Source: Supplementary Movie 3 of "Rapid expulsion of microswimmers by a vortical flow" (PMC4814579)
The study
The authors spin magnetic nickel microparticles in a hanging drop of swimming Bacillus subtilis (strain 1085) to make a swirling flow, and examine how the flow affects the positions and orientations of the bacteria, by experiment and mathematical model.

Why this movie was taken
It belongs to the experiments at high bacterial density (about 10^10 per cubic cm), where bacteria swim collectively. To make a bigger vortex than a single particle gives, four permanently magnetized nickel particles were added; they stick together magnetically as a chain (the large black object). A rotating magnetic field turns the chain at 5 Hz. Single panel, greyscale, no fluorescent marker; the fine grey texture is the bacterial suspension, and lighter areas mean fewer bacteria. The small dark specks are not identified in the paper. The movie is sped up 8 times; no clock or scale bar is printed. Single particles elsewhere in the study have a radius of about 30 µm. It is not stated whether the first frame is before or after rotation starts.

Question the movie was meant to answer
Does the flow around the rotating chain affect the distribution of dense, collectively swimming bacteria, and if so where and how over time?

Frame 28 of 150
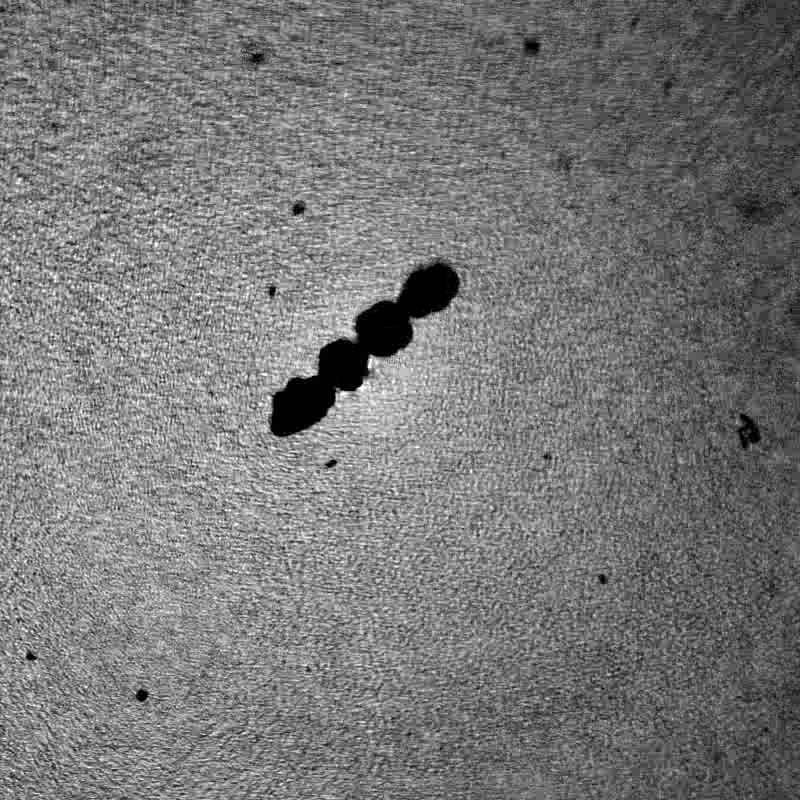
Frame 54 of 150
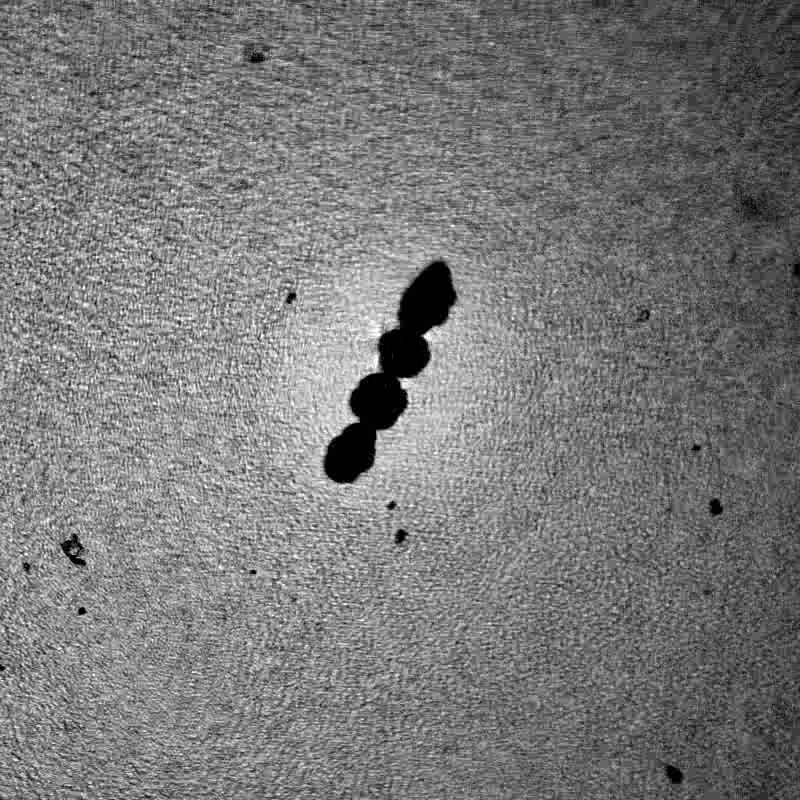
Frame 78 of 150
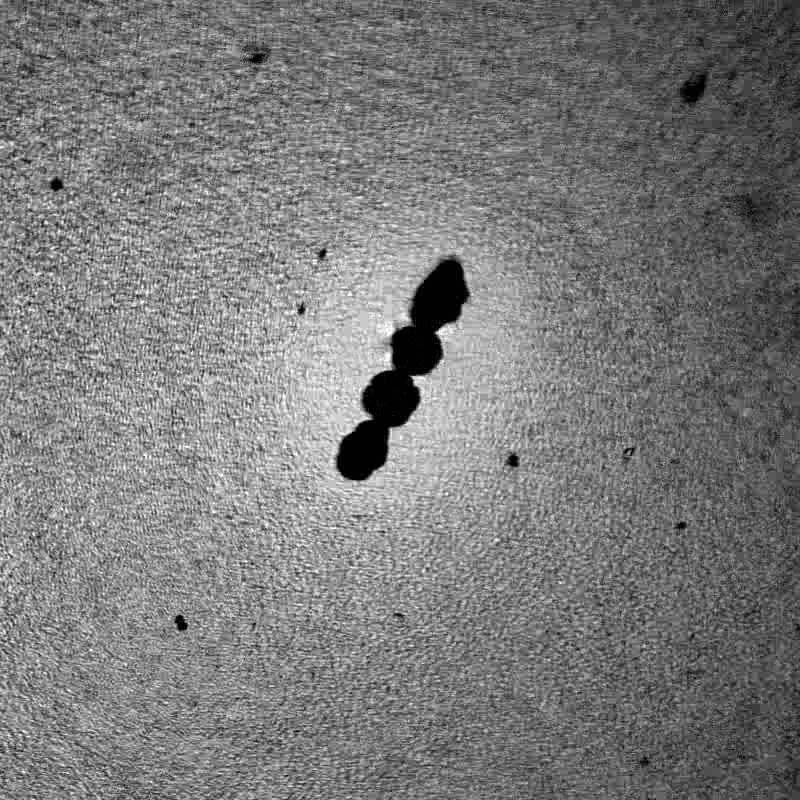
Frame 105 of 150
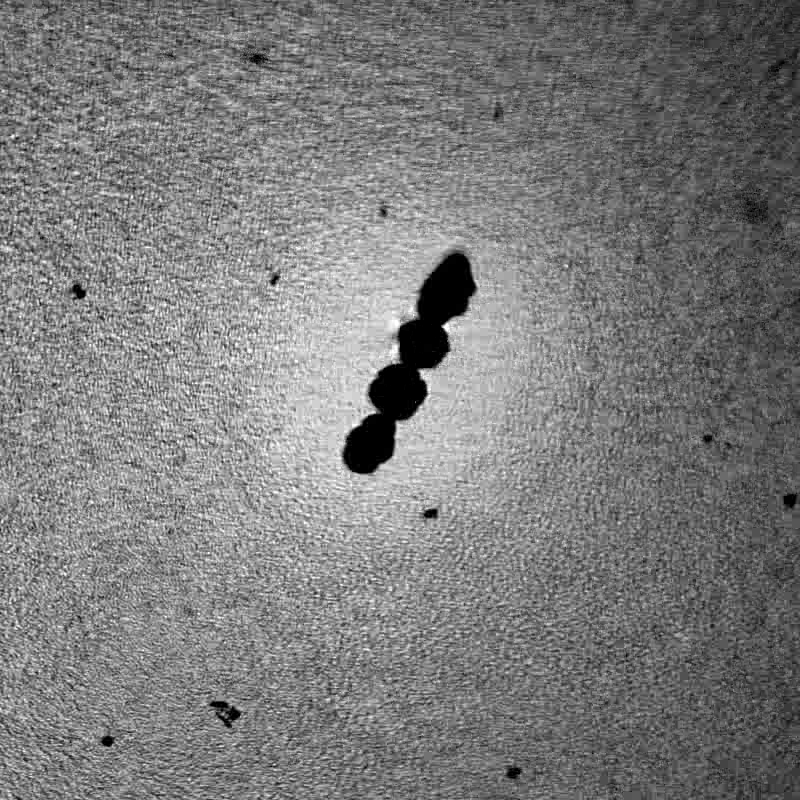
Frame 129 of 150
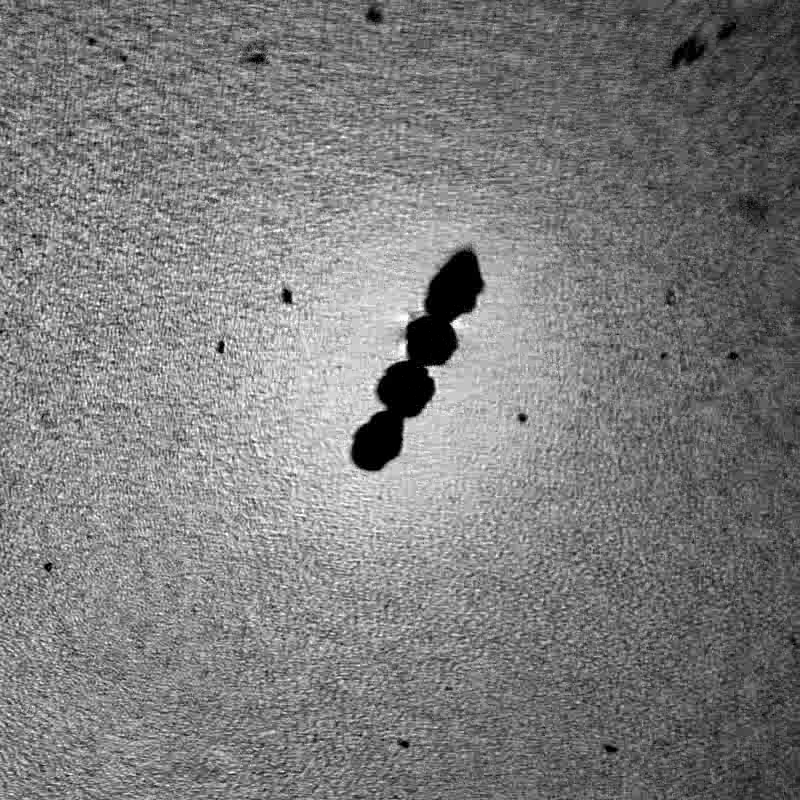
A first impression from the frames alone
Collectively swimming bacteria leave the vortex core, giving a round cell-poor zone centred on the rotor. The frames show no halo in frames 1-5, faint lightening near the chain by frames 18-28, a round clearing by frame 54 and a wide one by frames 129-150, with weaker grain inside. It keeps its place at all chain angles and sits at the chain's new position. Circular flow should not thin an evenly mixed passive suspension, and collective mixing might have been expected to erase any bias. Inference: shear holds rods near the streamlines and swimming carries them to wider circles faster than collective motion refills the core.

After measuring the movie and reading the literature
Swimming bacteria clear out around a spinning rotor
In the one recording of a magnetic particle chain spinning in a dense drop of swimming bacteria, a round, lighter zone taken to hold fewer bacteria grows around the chain within about a minute, which the source paper itself reports, plots and explains.

The tests that would settle the cause at this density are missing: no dense killed-cell run, no dense run with the rotor stopped, and no cell counts. What follows rests on one dense recording, with dilute controls of one movie each.

The observation holds. The chain starts to turn at about frame 6. Within the first frames of rotation the bacterial grain lines up along circles around the rotor, which it does not do while the rotor is still. The clearing comes later. In all 15 successive windows the region beside the chain is brighter than the outer field, rising from 1.08 to about 1.33 times. Its half-height edge moves from about 75 to 185 pixels, near 210 um on an inferred scale. The zone is round in 8 of 8 sectors and follows the rotor, though its centre lies slightly off it. Grain fades in the same place.

Motility plus vortex shear is the best explanation. In dilute live cells the count nearest the rotor falls by 89% and recovers after rotation stops; in killed cells it falls by 10%. A slower chain clears faster, which argues against centrifugal sorting.

Several measurements do not fit neatly. The killed cells show a small inner fall and outer rise, so weak passive redistribution remains possible. Alignment alone proves nothing, because the authors say that killed cells align too. The inner loss has no dark rim to match it, so cells are not seen arriving on wider circles. The dense single-particle movie shows no clear bright halo. My edge also reaches 150 um later than in Fig. 2d. Trapping beneath the rotor, reported in the source for about 40% of cells from the zone and in a later paper, may account for part of the loss.

Seen: alignment and a growing bright, low-grain zone. Inferred: fewer cells. Untested here: the need for swimming at this density, and how far collective motion refills the core.

Nothing here is new. The source paper shows the clearing in Fig. 2a,b, plots it in Fig. 2c,d and states the same mechanism in the text and in this movie's caption. It also contains the killed-cell and stop-rotation tests, at low density. Verdict: confirmed, mostly well explained, already reported; low interest.

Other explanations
1. Passive secondary or centrifugal flow. For: three-dimensional flow; the small 10% inner fall and outer rise in killed cells. Against: live cells fall 89% in the same ring; the slower chain clears faster; killed cells stay even in PMC5883006. As main cause about 0.05.
2. Optical effect (glow, focus, or scattering changed by alignment). For: bright spots in the chain's notches; brightness is not a count. Against: alignment is complete by frames 6-14, while brightening goes on to frame 150; grain falls too and the rotor outline stays sharp. As main cause about 0.04; may alter the apparent depth.
3. Inward trapping under the rotor or movement out of the focal layer. For: the paper says about 40% of cells from the zone are trapped; cells reappear at the rotor first after stopping in Movie 1 (9.9 at 1.4-2R against 3.8 at 2-3R); motile cells gather beneath a faster particle (PMC5883006); no dark rim. Against: nothing dark grows out from the chain, whose area falls from 9066 to about 8700 px. As a contributor about 0.5; as the only cause about 0.05.
4. Collective motion clearing the core. Against: clearing occurs in dilute Movie 1; Movie 5 and the paper say collective motion weakens it. Under 0.03.

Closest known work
PMC4814579 (source, opened): the same finding, plot and mechanism; nothing is left as new.
PMC5883006 (opened; same group, 2018): dense B. subtilis round a spinning nickel particle, bright depletion halo, motile cells gathered beneath, killed cells even. Differs: single 60 um particle at 100-400 Hz; subject is the trapped droplet and its explosion after stopping.
PMC9728977 (opened in part): V. cholerae in time-periodic vortex arrays; swimmers gather at vortex boundaries at intermediate flow and are trapped in cores in strong flow. Differs: unsteady array, no rotor.
Source ref. 5 (planar shear depletion) is known only from the source's discussion, not opened.

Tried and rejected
Saturation, frame-wide drift and repeated frames as causes: rejected. Dark rim: not found, but outer rings carry null noise of about 0.03, so a weak wide rim cannot be excluded. Rotor thickening from trapped cells: not found.
Killed cells: my first reading, flat after onset, was too strong; finer counts give a 10% inner fall and a 10% outer rise. A cruder dark-pixel measure likewise rose in the outermost zone (2.6 to 5.1%) and fell next to the rotor (0.92 to 0.56%) between the first and last windows. The step at onset (about 18 to 8) comes with the first turning frames and swings frame to frame (5.5, 12.8, 5.9), so motion blur or exposure is likely, not proven.
Movie 5: grain falls but brightness does not rise, so not counted as a repeat. Frame time is not printed; the 3-frame cycle at 5 Hz and 8x fits 40-50 s in all, inference only.

